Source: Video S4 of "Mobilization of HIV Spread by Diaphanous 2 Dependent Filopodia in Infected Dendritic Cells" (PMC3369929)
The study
The authors infect human dendritic cells and other cell types with fluorescently tagged HIV and film them live, to learn how newly made virus gets from an infected cell to neighbouring CD4 T cells.

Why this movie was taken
The authors wanted a cell line to compare with infected primary dendritic cells and to use in experiments that are difficult in primary cells. It shows the human monocytic line U937 infected with HIV-iGFP, an HIV carrying eGFP inside its Gag structural protein. Green is Gag-eGFP, in the cell body and in viral particles; grey is transmitted light (DIC). The two are overlaid in a single panel. Live widefield imaging, one focal plane, 60x objective; exposures set to detect single particles can make cell bodies look overexposed. No T cell co-culture is mentioned for this movie. Scale bar 15 µm. The caption gives a duration of 1 min; it refers to settings of about 3 frames per second, but 121 frames over 1 min would be about 0.5 s apart, so the exact interval is unsure. No clock is printed.

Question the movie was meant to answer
Where is the Gag-eGFP signal in and around infected U937 cells, what does the cell surface look like, and how do they change over time?

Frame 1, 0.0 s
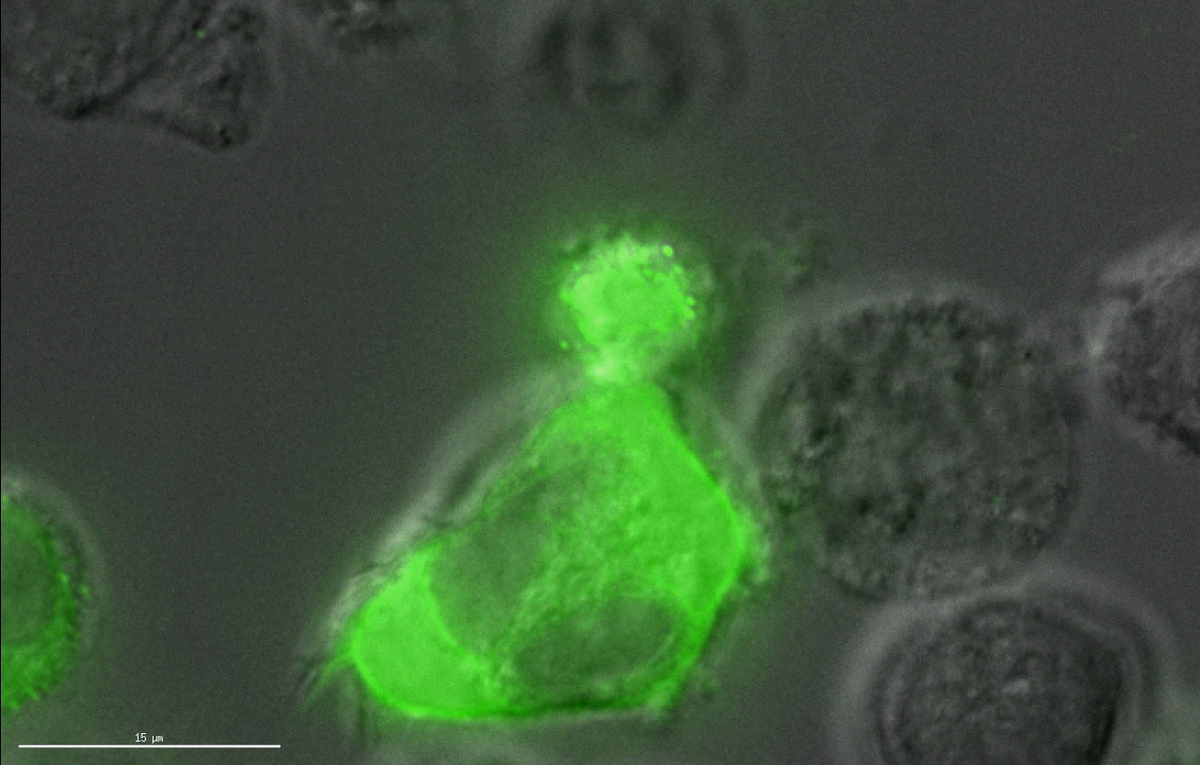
HIV Gag is made in the cytosol, moves to the inner face of the plasma membrane and assembles there into particles that bud outward. In macrophages and dendritic cells, virus can also collect in pockets of membrane that look internal. Because HIV-iGFP carries eGFP inside Gag, both the cytosolic pool and the particles are visible. The movie asks where Gag sits in this monocytic line, and whether the particles and the membrane bearing them move over seconds.

The central infected cell is already deep into Gag production: Gag-eGFP fills its cytoplasm, although exposure exaggerates this. Two smooth, dimmer areas are probably nuclei or nuclear lobes that largely exclude Gag, so this could be a lobed nucleus, a binucleate cell or a small fused syncytium. A rounded body joined at a narrow neck also contains Gag and bears bright puncta around its rim, consistent with assembling or budded virus; it may be a large protrusion or a second infected cell pressed against the first. Thin membrane folds fringe the main cell, with fine Gag-positive projections at its lower end. A second infected cell, at the field edge, also has puncta along its surface. Most neighbours lack detectable Gag, so are uninfected or not yet expressing it.

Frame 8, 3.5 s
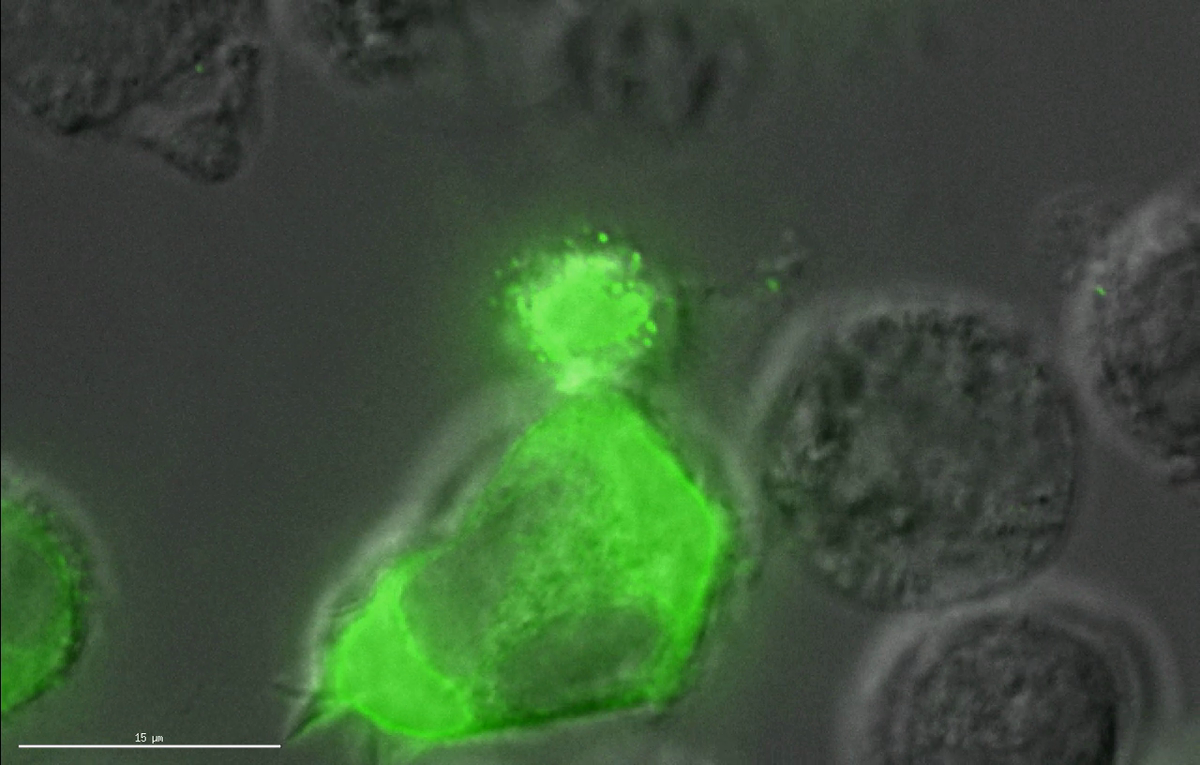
The virus-bearing surface stays dynamic while the infected cell shifts as a whole. The rounded body sways slightly toward its neighbour, then back past its starting point, and in the last second it and the main cell move a micron or more away. That is too fast for crawling, so passive rocking of a loosely attached cell in moving fluid is likely, especially as other cells drift too. The neck holds.

Gag-positive puncta now stand clear of the body's Gag-filled core, yet travel with it while changing positions relative to each other. They are therefore probably held on mobile surface folds or fine projections outside the cytosol, although a focus change could help reveal them; nothing shows new budding.

A separate punctum crosses the medium by about 3 µm in half a second, as expected for free virus or Gag-bearing debris. Others lie on Gag-negative neighbours, one moving with its cell, suggesting attachment; this does not show infection or uptake.

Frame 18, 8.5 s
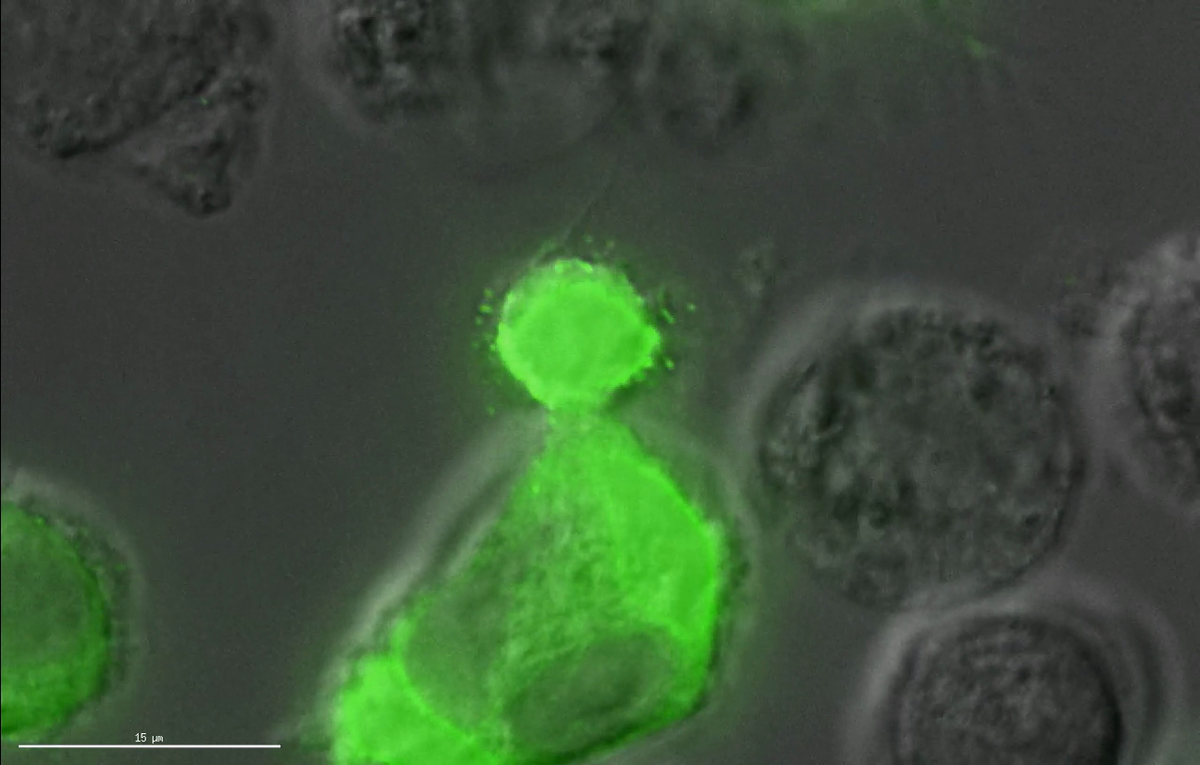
The rounded, Gag-filled body probably tilts or settles into the focal plane, bringing its surface architecture into view. Its core appears to widen from about 7.5 to 9 µm, only about half of it by 6 s and the rest by 8 s. Even this steady change is far too fast for growth or new Gag synthesis. Puncta now stand up to about 2 µm off its edge, and a fine process a few microns long reaches away from the main cell. This strengthens the idea that Gag-positive particles are held outside the body on thin projections, though not every punctum has a visible stalk. The narrow junction stays dimmer than either side, so cytoplasmic continuity remains unproven.

The main cell and body descend together by about 1.5–2 µm while adjacent cells barely move, consistent with passive drift rather than stage motion. Puncta on or near Gag-negative neighbours fade, more likely from focus or movement than uptake. A third Gag-positive cell, or part of one, enters at the upper edge with a streak-like extension.

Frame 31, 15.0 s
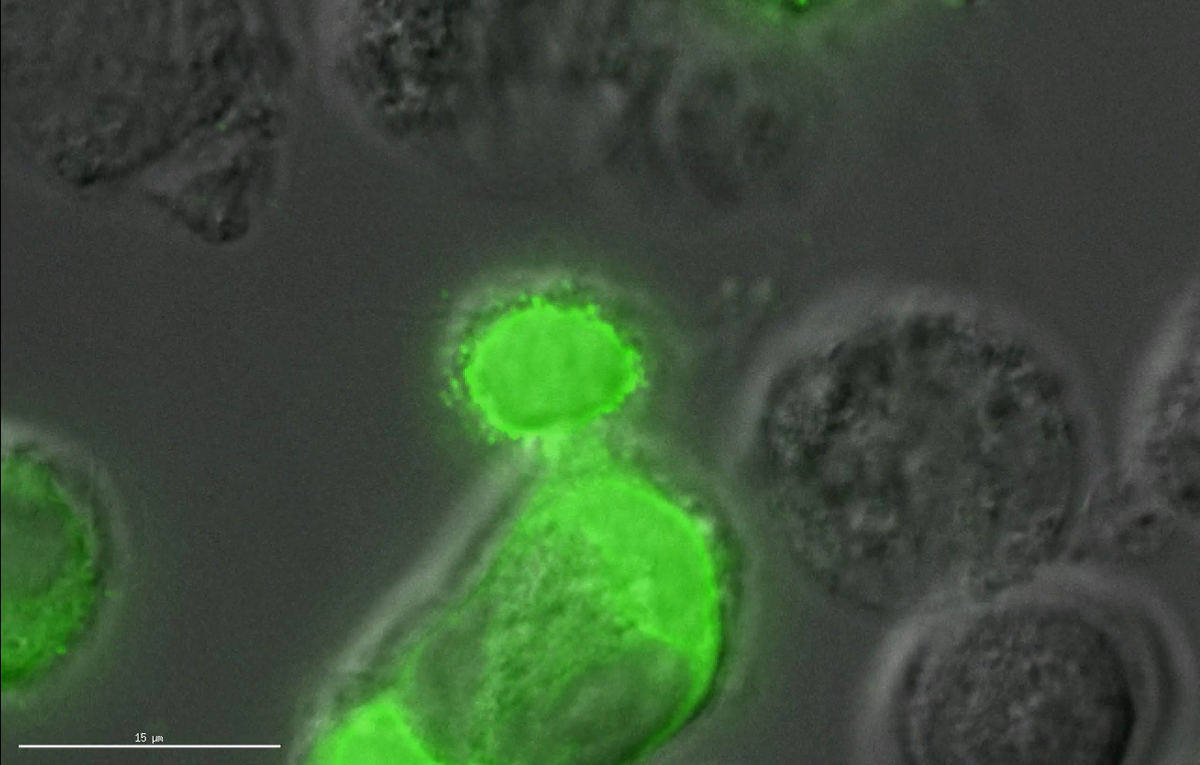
The rounded, Gag-filled body tilts or flattens on its junction with the main cell, most clearly from 12 s. Its core goes from nearly round to an oval about 10 by 8 µm, while it shifts roughly 2 µm downward and slightly sideways. Its lower edge becomes sharply bounded, and the main cell's pointed apex becomes blunt, leaving a dim, filmy bridge about 2 µm long with a few Gag-positive spots. This makes a separate cell or well-demarcated lobe more plausible, though focus also changes and continuity is still unresolved.

A ruffled fringe now surrounds the body's upper side, and Gag puncta sit within it, supporting particles held on folds or short projections. Outlying puncta disappear from one side and remain on the other, probably because the body turned rather than released virus.

The infected cell at the field edge moves oppositely, up about 3 µm, ruling out simple stage drift. Near the Gag-negative neighbour, small debris carries Gag signal at 12–14 s, then dims, more likely through focus than uptake.

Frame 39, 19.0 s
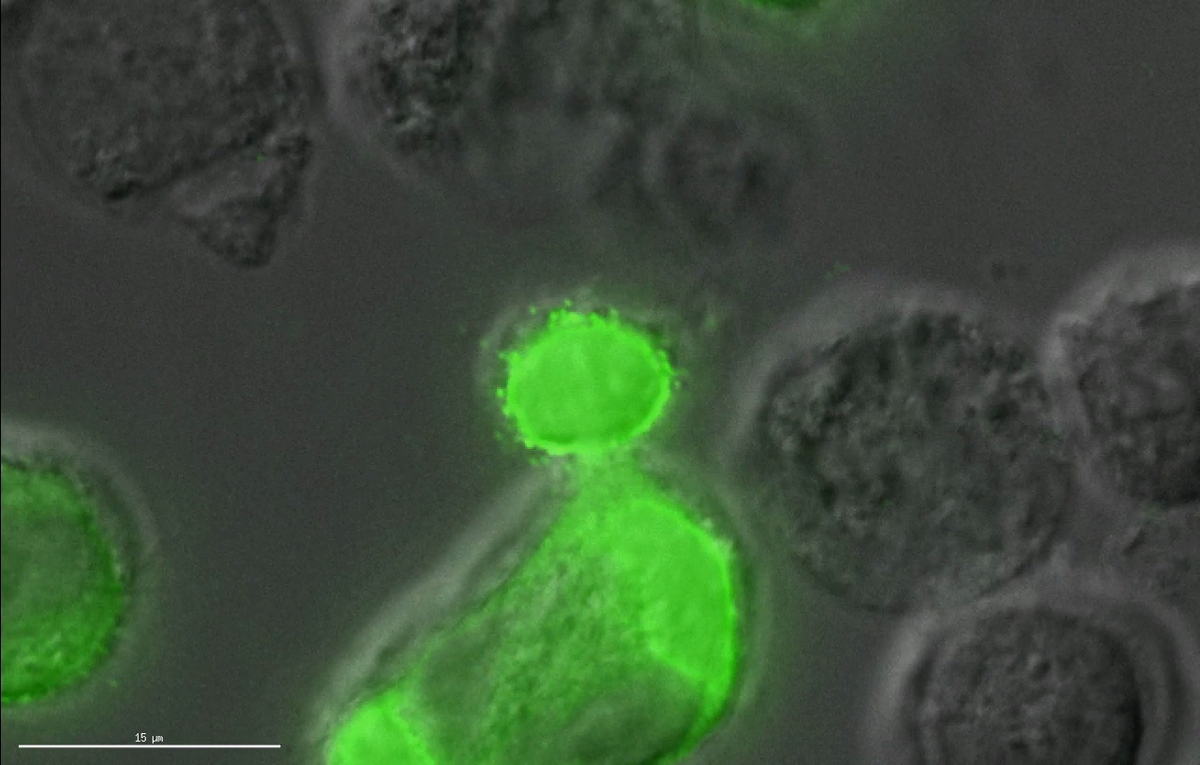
The infected pair is still being carried passively, with the rounded body and main cell staying coupled. They barely change position until 17.5 s, then shift about 1.5–2 µm sideways within roughly a second, with the body moving slightly farther. The infected cell at the field edge and an upper Gag-negative cell drift the same way, while one Gag-negative neighbour stays put and another slides about 5 µm toward it. This fits fluid drift among loosely attached cells better than crawling.

During this shift, at 18–18.5 s, a thin process without clear Gag signal crosses most of the gap between the body's side and the large Gag-negative neighbour. It changes angle and is lost by 19 s. It probably comes from the body's folded surface, but its base, and any contact at its far end, are unresolved.

As the body turns or refocuses, Gag puncta become crisp along its lower margin, facing the junction. The main cell's apex tapers again and the bridge looks shorter and more evenly Gag-positive, so the earlier blunting was probably a reversible tilt. Whether cytoplasm connects them remains open.

At 18.5 s one punctum lies 2–3 µm off the body, fainter by 19 s; it could be on an unseen projection or free.

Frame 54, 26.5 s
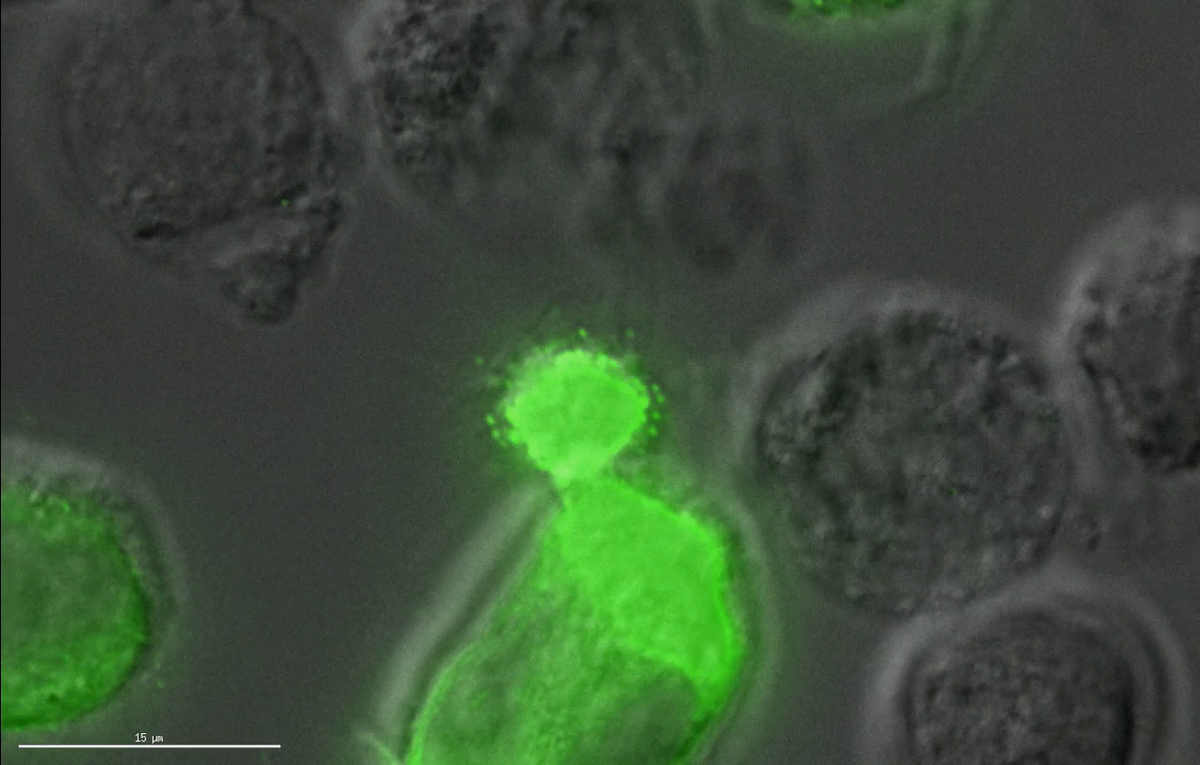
The pinched junction between the rounded body and the main cell comes into clearer view, and cytoplasmic continuity looks more plausible than it did earlier. Until about 24 s the body stays a broad oval above a dim bridge. By 26.5 s its core has narrowed from about 9.5 to 8 µm and tapers into a short, bright Gag-positive waist about 2–3 µm wide. The blunted, demarcated look at 15 s was therefore weak evidence for a separate cell, although out-of-focus overlap could still mimic continuity. The main cell's flank and lower end shift too, so tilt or refocusing is likelier than contraction or Gag loss.

As the core narrows, Gag puncta remain 1–2 µm outside it over the top and sides, further supporting particles held on folds or projections.

From 23 s, the infected cell at the upper edge displays a thin membrane veil reaching roughly 8–10 µm out, with only faint Gag signal. Its edge folds and moves back by 26.5 s, which could be flexing, drift or focus.

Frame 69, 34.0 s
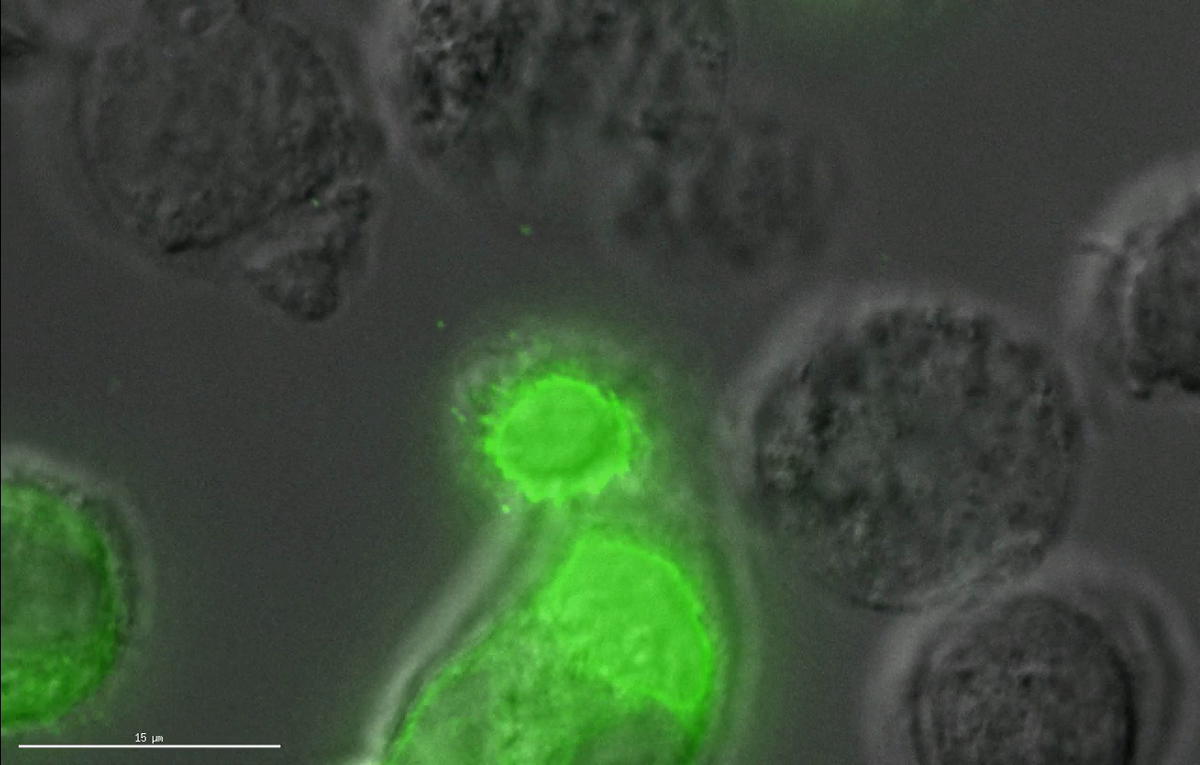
The rounded, Gag-filled body again looks separated from the main cell, so the bright waist at 26.5 s depended on view and did not settle whether their cytoplasm is continuous. From about 30 s the waist dims, and by 34 s the main cell's apex is blunt and lies about 2 µm away. Dim membrane still spans the gap, consistent with tilt or refocusing rather than scission.

The body's core is now bounded by a brighter, serrated Gag-positive rim, as expected if Gag concentrates at the plasma membrane and on short projections. A wide, filmy fringe with only faint Gag signal surrounds its upper side, with a few puncta in it, so surface membrane extends well beyond the Gag-rich cytoplasm.

At 28–30 s a thin process, at least 5 µm long and without clear Gag signal, reaches from the body toward Gag-negative cells, then fades. Contact is unproven. Two puncta in the medium at 34 s could be free virus or debris; their release was not seen.

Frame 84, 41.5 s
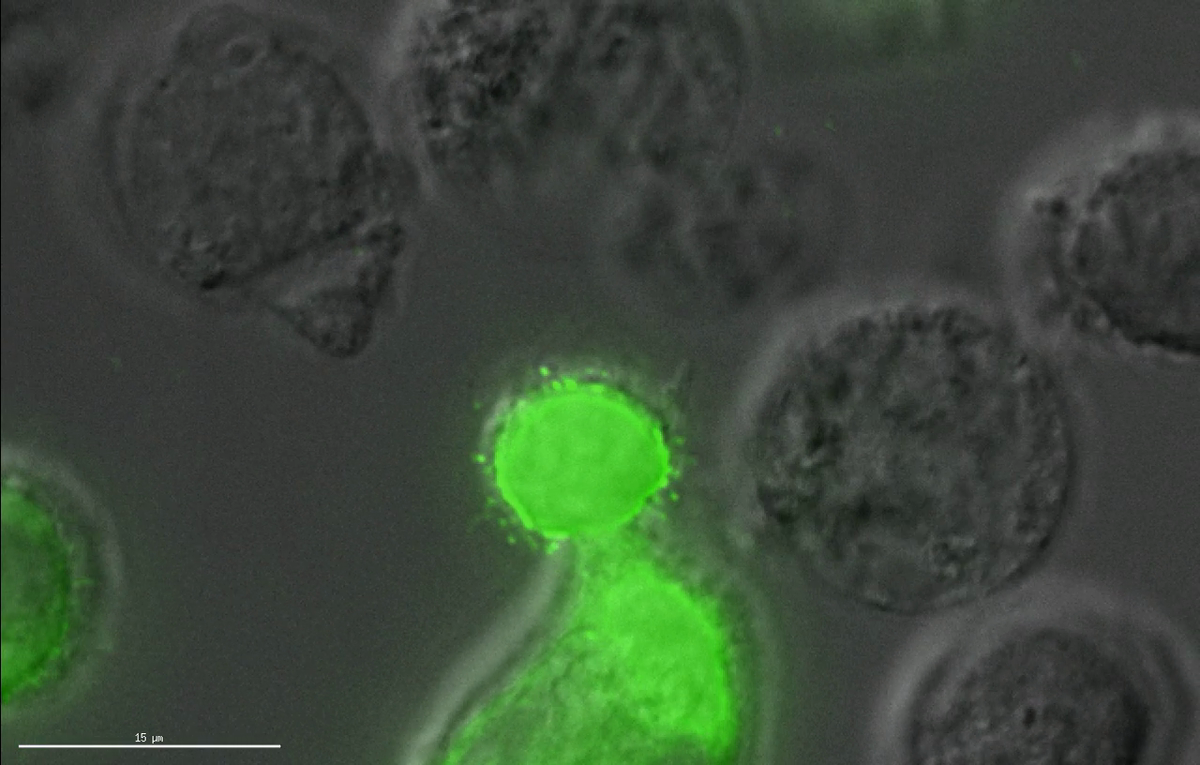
The rounded, Gag-filled body probably turns or settles so that its widest section comes into focus, and its particle-bearing surface is now seen in profile. Its core widens gradually from about 8.5 to 10 µm over the whole interval, still too fast for growth or new Gag synthesis. From 36.5 s, discrete Gag puncta line the top and both sides, many 1–2 µm outside the rim. They keep this standoff as the body shifts about 2 µm, which strengthens the case for particles held on folds or fine projections. Some short processes have no clear Gag signal.

The main cell's apex tapers again and a dimmer Gag-positive bridge reaches the body by 41.5 s, yet the body's bright rim continues across the junction. This favours a membrane boundary between them, though overlap still prevents a firm answer.

The upper infected cell's Gag-poor veil comes back into view at about 35–36.5 s as a straight, slanting edge, then blurs and lies flatter. The veil had therefore not been withdrawn for good; it is probably flexing or moving through focus.

The Gag-negative cell at the opposite edge and the infected edge cell both drift several microns, supporting passive movement. Occasional puncta in the medium appear and vanish; none is seen leaving a cell.

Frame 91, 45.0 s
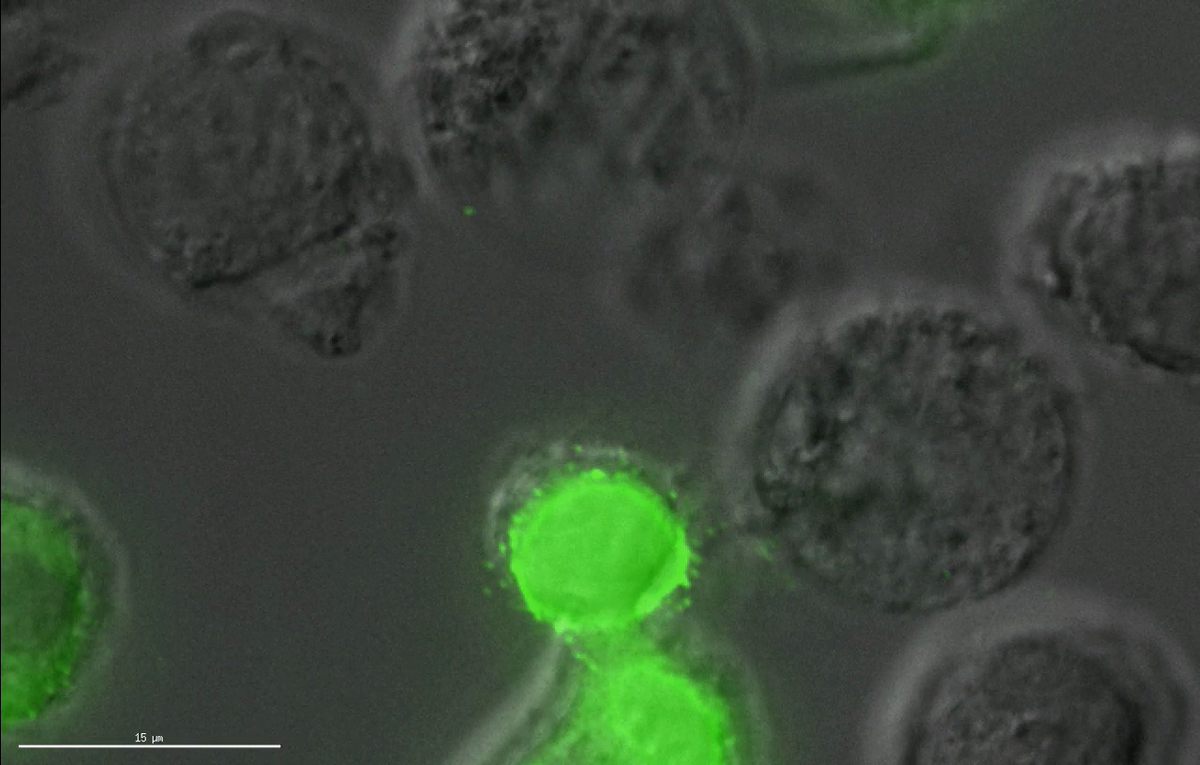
The infected pair is carried bodily past nearly stationary neighbours, and the junction holds. The rounded body creeps until about 44 s, then accelerates, covering about 5 µm in all, with about 2 µm in the last half second. The main cell moves about 4 µm the same way, so passive flow or rolling fits better than crawling, although a pull through the junction could add to it. Fine Gag-positive spots appear in the gap at 45 s, but continuity remains unresolved.

A ruffled, mostly Gag-poor fringe becomes more prominent on the body's trailing side, probably surface folds bent by drag or revealed by tilt. Puncta within it still travel with the body.

From 43 s, faint Gag-positive specks and filmy material appear by the large Gag-negative neighbour, then move 2–3 µm roughly with the body. They may lie on a thin process from it, or be drifting debris; transfer is not shown.

The upper infected cell's veil, about 9 µm long, returns as a slender extension with Gag mainly near its base. Its return favours changing focus or flexing over the earlier possibility of retraction.

